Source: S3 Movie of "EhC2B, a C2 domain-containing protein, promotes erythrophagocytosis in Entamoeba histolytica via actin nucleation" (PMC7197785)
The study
The authors examine EhC2B, a protein with a C2 domain, in the parasitic amoeba E. histolytica. They ask where it sits in living trophozoites and whether it has a part in the uptake of other cells and in actin assembly.

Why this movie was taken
It is a photobleaching (FRAP) experiment on a live trophozoite (strain HM1:IMSS) stably expressing GFP-tagged EhC2B (green, the only channel shown). An area about 5 µm across, in a part of the cell with a phagocytic cup, was bleached for 500 ms and then imaged; a nearby unbleached region of the same cell was the control. The bleached area is not marked in the two frames seen, and the cargo is not visible or named. Confocal microscope, 60x objective, single panel. Scale bar 5 µm (printed "µM"). The printed clock runs from 0.000 to 161.814, probably seconds, about 1.1 s per frame over 150 frames; the caption instead says about 4 frames/s.

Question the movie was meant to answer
What happens to the GFP-EhC2B signal in the bleached area over time, compared with the rest of the cell?

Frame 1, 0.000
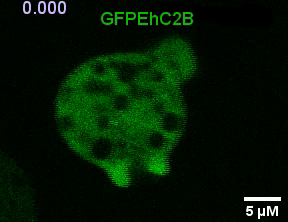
This trophozoite appears to be reaching out to engulf something, and GFP-EhC2B is concentrated in the machinery doing it. Two blunt arms project from one side of the cell and flank a dark gap a few micrometres wide, as the rims of a phagocytic cup would in section. Both arms are clearly brighter than the cell body, so the protein is enriched there. The cargo is unlabelled, so I can't tell what, if anything, fills the gap.

Many C2 domains bind membrane phospholipids, often with calcium, and amoebic cups are known to extend by actin polymerisation beneath the membrane. EhC2B could link the two, though this frame can't show that.

The rest of the protein forms a large cytosolic pool, excluded from round compartments that are probably vacuoles. A rounded lobe on the opposite side, probably a pseudopod or bleb, carries only about cytosolic levels, so not every protrusion enriches EhC2B.

Bleaching asks whether cup EhC2B is held in place or exchanges with this pool. Freely exchanging molecules would restore the signal; tightly bound ones would leave it dark. Both arms are still bright and no bleached patch is obvious, so this is probably the pre-bleach state.

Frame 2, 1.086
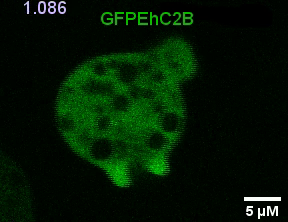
The cup holds its EhC2B steady over this second. Both arms keep their shape and stay brighter than the cell body, and the gap between them neither widens nor closes, so any extension or closure is too slow to show in one frame interval. Vacuoles shift and sharpen only slightly, as expected from small movements of the cytoplasm through the optical section.

A stable bright arm does not mean stable molecules: EhC2B could be binding and leaving continually, with arrivals balancing departures, and the arms would look just the same. Only removing the fluorescence from one patch can separate that from a fixed scaffold.

No darkened area appears in either arm or the cytoplasm, so this is most likely still the pre-bleach baseline. A bleach that had already refilled between frames is possible but would require very rapid exchange, and nothing here supports it.

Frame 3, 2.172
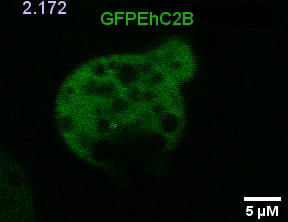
The bleach has now destroyed the GFP on EhC2B across the cup, which confirms that the first two frames were the baseline. The protein itself has probably not left: both arms, the brightest parts of the cell a second ago, have fallen well below the unbleached cytoplasm, yet a faint trace of each remains where it stood. The arms probably persist, now filled with EhC2B that no longer fluoresces.

The dark zone also takes in the cytoplasm at the cup's base and around the two nearest vacuoles, spanning roughly 10 µm, wider than the stated 5 µm spot, and it fades gradually into the lit cytoplasm. Mobile cytosolic EhC2B probably swapped across the border during the 500 ms pulse, though scattered laser light could also widen it. The far cytoplasm and the opposite lobe keep most of their signal, leaving a fluorescent supply. Neither arm has yet refilled, so any replacement of the cup pool is not complete within this interval.

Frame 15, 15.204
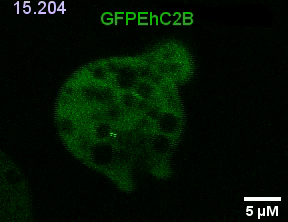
The cup is drawing fluorescent EhC2B back in from the rest of the cell, so much of its EhC2B is exchangeable rather than locked in place. Both arms are faintly outlined by about 4 s, clear by about 9 s and still brightening at 15 s, when they have regained about a quarter of what the bleach removed. They reappear where they stood with the gap open, so the bleach left the cup's structure intact, as I suspected. Fluorescence also returns around the two nearby vacuoles, while the distant cytoplasm dims by about 15%. A neighbouring trophozoite at the edge of the field keeps its signal, so this dimming is the donor pool giving up EhC2B rather than loss to the imaging light.

The arms are again brighter than the cytoplasm at the cup's base, through which at least part of their supply probably came. Diffusion alone would not favour the far end of that path, so binding sites in the arms, perhaps membrane lipid or actin-associated partners, are probably capturing arriving molecules. Arms and base have regained similar fractions of what each lost, so the pre-bleach pattern is returning as a whole. Recovery is incomplete: the arms reach only about two-thirds of the cell body's level, and whether a bound fraction stays dark is still open.

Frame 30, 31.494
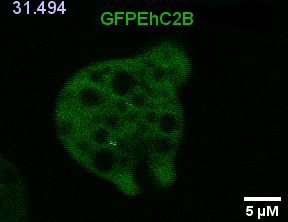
The cup keeps recapturing EhC2B while still being remodelled. Both arms gain signal gradually and now slightly exceed the cell body, by about a fifth at their brightest, so most of the cup's EhC2B is probably exchangeable. Exceeding the body supports local retention in the arms, because simple mixing could only equalise them. The cytoplasm at the cup's base stays dimmer in absolute terms, but it has regained about the same share of its own loss, roughly two-fifths, so it is not lagging behind. Part of its dimness could be the cup's unlabelled interior, or an organelle there, lying just out of focus.

The arm farther from the large vacuole lengthens by about 1.3 µm and broadens, while the other advances about 0.7 µm and the gap looks deeper and slightly narrower. Actin assembly probably drives this extension. Several vacuoles also shift about 1 µm toward the cup while the lobe on the opposite side draws in slightly, so cytoplasmic flow may help deliver EhC2B. The growing arm may also look brighter because more of it now lies in the optical section. The cup remains open.

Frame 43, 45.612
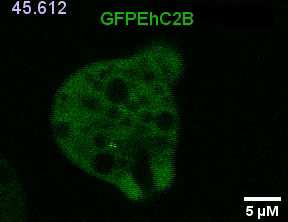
The cup is rebuilding its EhC2B enrichment while its rim keeps advancing. Both arms, only slightly above the cell body earlier, now outshine it about 1.5-fold, still short of the nearly twofold enrichment before the bleach. This is strong evidence for capture in the arms: mixing alone could at best equalise the arms with the cytoplasm, and the narrow arm is too slender for thickness to explain its brightness easily. The base's lingering dimness is a poorer guide, since it merges with the deepening gap and may largely be unlabelled cup interior.

The arm beside the large vacuole grows about 1.2 µm and leans toward its partner, mostly in the second half of the interval, narrowing the mouth. The other arm extends about 0.8 µm. Local actin polymerisation probably drives this, with EhC2B loading onto the growing rim, though its role can't be read from location. The upper large vacuole drifts about 1 µm cupward, consistent with cytoplasmic flow. The lobe on the opposite side retracts by about 1 µm, so the cell may be shifting its contents from that protrusion toward the cup. A narrow opening still seems to separate the tips, so closure isn't shown.

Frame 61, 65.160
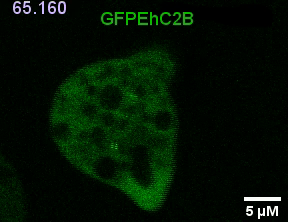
The cup has closed in this optical section: its two arms meet at their tips and enclose the unlabelled space, about 6 µm long and 2.5–3 µm wide. Both arms bend inward, the one farther from the large vacuole sweeping about 1.6 µm and its partner about 1.2 µm, leaving only a slit by about 52 s and a continuous bridge by about 54 s. The joined rim then pushes almost 1 µm further out and also thickens inward, shortening the space by about 1 µm. Protrusion therefore outlasts contact, probably driven by continued actin assembly. The opposite lobe retracts by more than 1 µm over the same interval.

EhC2B is now most concentrated in this distal cap, nearly twice the cell body and close to the pre-bleach contrast, while the sides of the cup nearer the base are closer to cytosolic levels. The enrichment therefore appears to follow the closing rim rather than coat the whole cup evenly. Exchangeable binding would permit such redistribution, though forward flow and the cap's thickness may contribute.

One plane cannot show whether the membranes have fused or an opening remains elsewhere. The enclosed space still sits at the cell edge, so internalisation isn't established.

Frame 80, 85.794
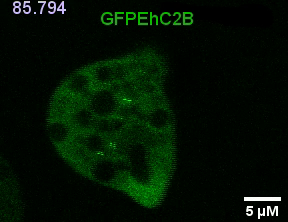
The cup largely pauses in its closed form: the enclosed space stays at the cell edge and shortens by only about half a micrometre, at its distal end, while the distal cap stops advancing, its tip drawing back slightly, by about 0.5 µm. EhC2B nevertheless stays concentrated in the cap, at nearly twice the cell body, about 30 s after the arms met. Because its pool exchanges within tens of seconds, this enrichment probably reflects binding sites that are still available. In many phagocytes the actin coat is shed once a phagosome seals, so closure may be unfinished here, or the coat may be slow to disassemble.

The opposite lobe continues the retraction it began before the cup closed, losing another 1.3 µm or so without gaining EhC2B, again setting it apart from the cup.

Small puncta also stand out deep in the cytoplasm. One near the cup-side vacuole has been there since the bleach; one beside the large central vacuole sharpens early in this interval, and a second near the cup-side vacuole appears by about 74 s. They barely move now, so they could be EhC2B on small compartments, aggregates or autofluorescent granules drifting into focus; their doubled look is probably a scanning effect.

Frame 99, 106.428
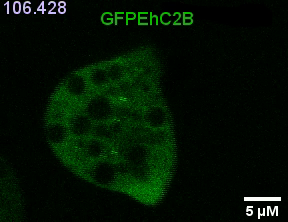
The closed cup is turning into something more like a phagosome. Its enclosed space shortens from about 5.5 µm to a rounder dark core about 3 µm across. The loss is at the distal end, which was already shortening slowly and which blurs and partly fills with EhC2B-bearing cytoplasm from about 92 s onward. The outer tip of the cell hardly moves, so more cytoplasm now lies between the core and the cell edge. Membrane drawing together behind the cargo, or the compartment contracting and moving inward, would both do this. The space could also be tilting out of the plane, since several vacuoles sharpen over the same interval, so sealing remains unproven.

EhC2B is still most concentrated in the cap and shows no clear rim around the rounded core. Its binding sites therefore seem to stay where the cup closed rather than travel inward with the compartment.

The opposite lobe narrows further on its cup-facing side, still without enrichment. The puncta near the cup-side vacuole fade, while the one beside the central vacuole persists.

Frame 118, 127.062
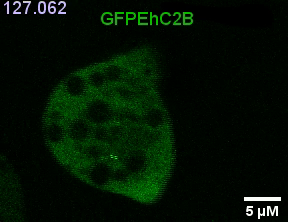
The former cup space now looks like a discrete vacuole-like compartment, while the cap beyond it keeps its EhC2B. The space loses its distal extension by about 117 s and becomes a rounder core about 3 µm across, fully surrounded by EhC2B-bearing cytoplasm in this plane. That fits membrane rounding up around cargo, although tilt remains possible and fusion can't be seen.

The core drifts about 1 µm toward the cap, so these frames weaken my earlier suggestion of inward movement. It still has no bright EhC2B rim.

EhC2B in the cap stays at nearly twice the level of the cell body, so its binding sites are probably still available more than a minute after the arms met. Only the area of strongest signal shrinks, by roughly a tenth, as the tip blunts and its concave flank flattens. That points to the cap changing shape rather than clearly losing EhC2B. The opposite lobe has almost stopped retracting.

The punctum beside the central vacuole fades by about 117–120 s while one near the cup-side vacuole brightens, so that punctum's earlier fading was not lasting; both probably move through focus.

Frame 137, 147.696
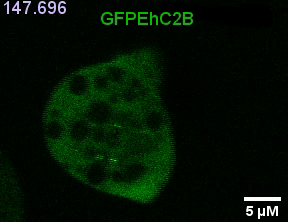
The compartment left by the cup is still being moved and reshaped, and may be starting to interact with a neighbouring vacuole. Its core drifts about 1 µm further toward the cap and stretches obliquely. By about 137–139 s it forms a nearly continuous dark profile with the small vacuole beside it. Docking or early fusion, as in phagosome maturation generally, would do this, but so would overlap in the optical section. A slight waist separates them again from about 145 s, and the core itself becomes gradually less dark after about 137 s, as if it were leaving the plane or shrinking. The stretching also shows that the earlier rounding was not a settled shape.

The cap keeps its EhC2B at nearly twice the level of the cell body and its tip holds position. Binding sites therefore probably remain at the cortex, while the compartment still shows no bright rim.

A small punctum among the central vacuoles is clearer by about 141 s. It lies several micrometres from the one that faded beside the large central vacuole, so it is a different body, and that one does not return.

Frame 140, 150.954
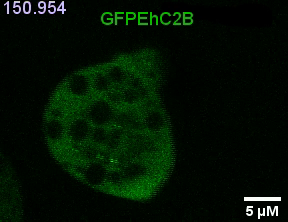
The compartment left by the cup now looks less like one fusing with its neighbour. EhC2B-bearing cytoplasm appears progressively between its core and the small vacuole beside it, and the core goes on becoming smaller and less dark. I would therefore step back from early fusion: the continuous profile was more likely close apposition, brief docking or overlap in the optical section. Vacuoles in the rest of the cell hardly change over these three seconds, so the fading is local: the compartment is either shrinking or sliding out of the plane by itself, and one section can't say which.

The cap's tip appears to round off and draw back by about 0.4 µm, mostly in the last frame. The neighbouring trophozoite, scanned at the same moment, brightens in the same frame. Two separate cells changing together suggests a shift in depth that begins late in this scan, rather than a local easing of the cortex. EhC2B remains enriched in the cap and still forms no bright rim around the core, so its binding sites appear to stay at the cap.

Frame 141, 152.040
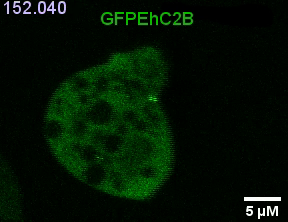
The trophozoite is now being sampled at a different depth, so most of this change is probably not remodelling. Within about 1 s, vacuoles change across the whole cell: the one at the cell edge nearly disappears, several others shrink or fade, and a new profile about 2 µm wide appears below the persisting large central vacuole. Coordinated fusion and formation of so many vacuoles would be implausibly fast. A small vertical shift of the cell or stage explains it better. The neighbouring trophozoite's signal also stepped up as the shift began, which favours the stage or focus over this cell alone. The compartment's gradual fading began before this jump, so the jump does not explain all of it.

The compartment's core is now a small dark profile beside the cap, if it is the same one, and too altered by the new plane to judge its volume or contact with neighbours. EhC2B stays enriched in the cap, about 1.7 times the cell body here, so that enrichment is not confined to one thin plane.

The opposite lobe is broader and sharper in this section, still without matching enrichment. The bright punctum newly visible at its neck probably entered focus rather than assembled there.

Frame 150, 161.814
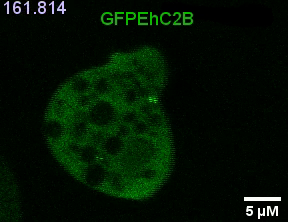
The cup's successor cap still holds its EhC2B at the end of the movie, while the cell body changes little beyond its vacuoles coming into clearer view. Vacuoles sharpen where they stand, mostly by about 156 s, and the one near the lobe's neck becomes distinct. With so little movement, the new focal plane is probably settling, which supports the depth shift inferred earlier, though small vacuole movements could contribute.

The core beside the cap stays small and dark, without a bright rim. A dimmer disc about 5 µm wide lies between the core and the central vacuoles, where a half-bright patch was already present before the depth shift. Its partial signal, kept in both planes, would fit a thick body such as the nucleus, though a vacuole just out of plane remains possible.

Overall, bleached cup EhC2B was replaced from the rest of the cell within tens of seconds, then remained enriched at the closure site for over 90 s. That favours dynamic local binding over a fixed scaffold. The movie gives no exact mobile fraction and does not establish that EhC2B drives actin assembly.

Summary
The trophozoite builds a cup whose arms concentrate EhC2B, at nearly twice the cell body, from a large, mobile cytosolic pool. At 0–1 s, two bright arms flank an unlabelled gap. Bleaching darkens the cup by 2.2 s, but fluorescent EhC2B faintly outlines the arms by about 4 s, slightly exceeds the cell body by 31 s, reaches about 1.5 times it by 46 s and is close to its original contrast by 65 s. The cup keeps working meanwhile: both arms extend and bend inward, meeting in this plane by about 54 s, probably driven by actin assembly, which is not imaged. The lobe on the opposite side retracts through most of the movie.

EhC2B then stays concentrated in the cap over the closure site. The enclosed space shortens steadily at its distal end into a rounder core by about 117 s, stretches again near 137 s, then fades gradually, and shows no bright rim. Uptake is therefore likely, but sealing is unproven. At about 151–152 s a depth shift, which also affects a neighbouring cell, accounts for most apparent vacuole changes. The cap remains enriched to the end.

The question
GFP-EhC2B disappears from the bleached cup and returns within tens of seconds: half of the arms' eventual signal is back about 17 s after the bleach, and it levels off from about 55–75 s. The unbleached cytoplasm dims mostly in the first 30 s. A neighbouring cell does not dim, and this cell's total signal stays nearly constant after the bleach, so the dimming is mainly donation to the cup rather than photobleaching by imaging.

The arms level off at about two-thirds of their original brightness, but the bleach also destroyed roughly 40% of the signal in this section. Relative to the cell body, the cup regains nearly all its enrichment, so a large immobile fraction is unlikely and recaptured cytosolic EhC2B accounts for most of the recovery. The movie answers clearly that signal returns (2.2, 15, 31, 46 and 65 s). The dark zone was about 10 µm wide and the cup moved and grew during recovery, so an exact rate constant and mobile fraction stay open, as does any role in actin assembly.

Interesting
1. EhC2B stays at the closure site for over 90 s without rimming the enclosed compartment. Its binding partners may belong to the cortex rather than the maturing phagosome. In the same organism, GFP-EhCaBP3 moves to the cup tip but remains after the phagosome detaches (PMC3531509), so the two may part at closure. Confidence in the cap enrichment is high; in the missing rim, moderate, because a thin rim could be unresolved. Three-dimensional imaging with actin and phospholipid reporters would test this.

2. The opposite lobe, which retracts through most of the movie, never matches the cup's enrichment. Companion recordings from the same paper show EhC2B-rich pseudopods and lobes with no visible cup, so the signal is not cup-specific; it may read a lipid, calcium or actin state of advancing edges. Confidence in the contrast is high for this cell; the cause is a guess. Compare extending and retracting cups, pseudopods and blebs alongside free GFP and a lipid-binding C2 mutant.

3. The enclosed space narrows, rounds and stretches, so it may hold soft cargo or mainly fluid, as in macropinocytosis. Red cells taken up in the companion recordings also lie in elongated slots, so a red cell would fit. Confidence is low: cargo is unlabelled and tilt could mimic these changes. Labelled red cells, rigid beads and fluid dextran, imaged in volume, would separate these.

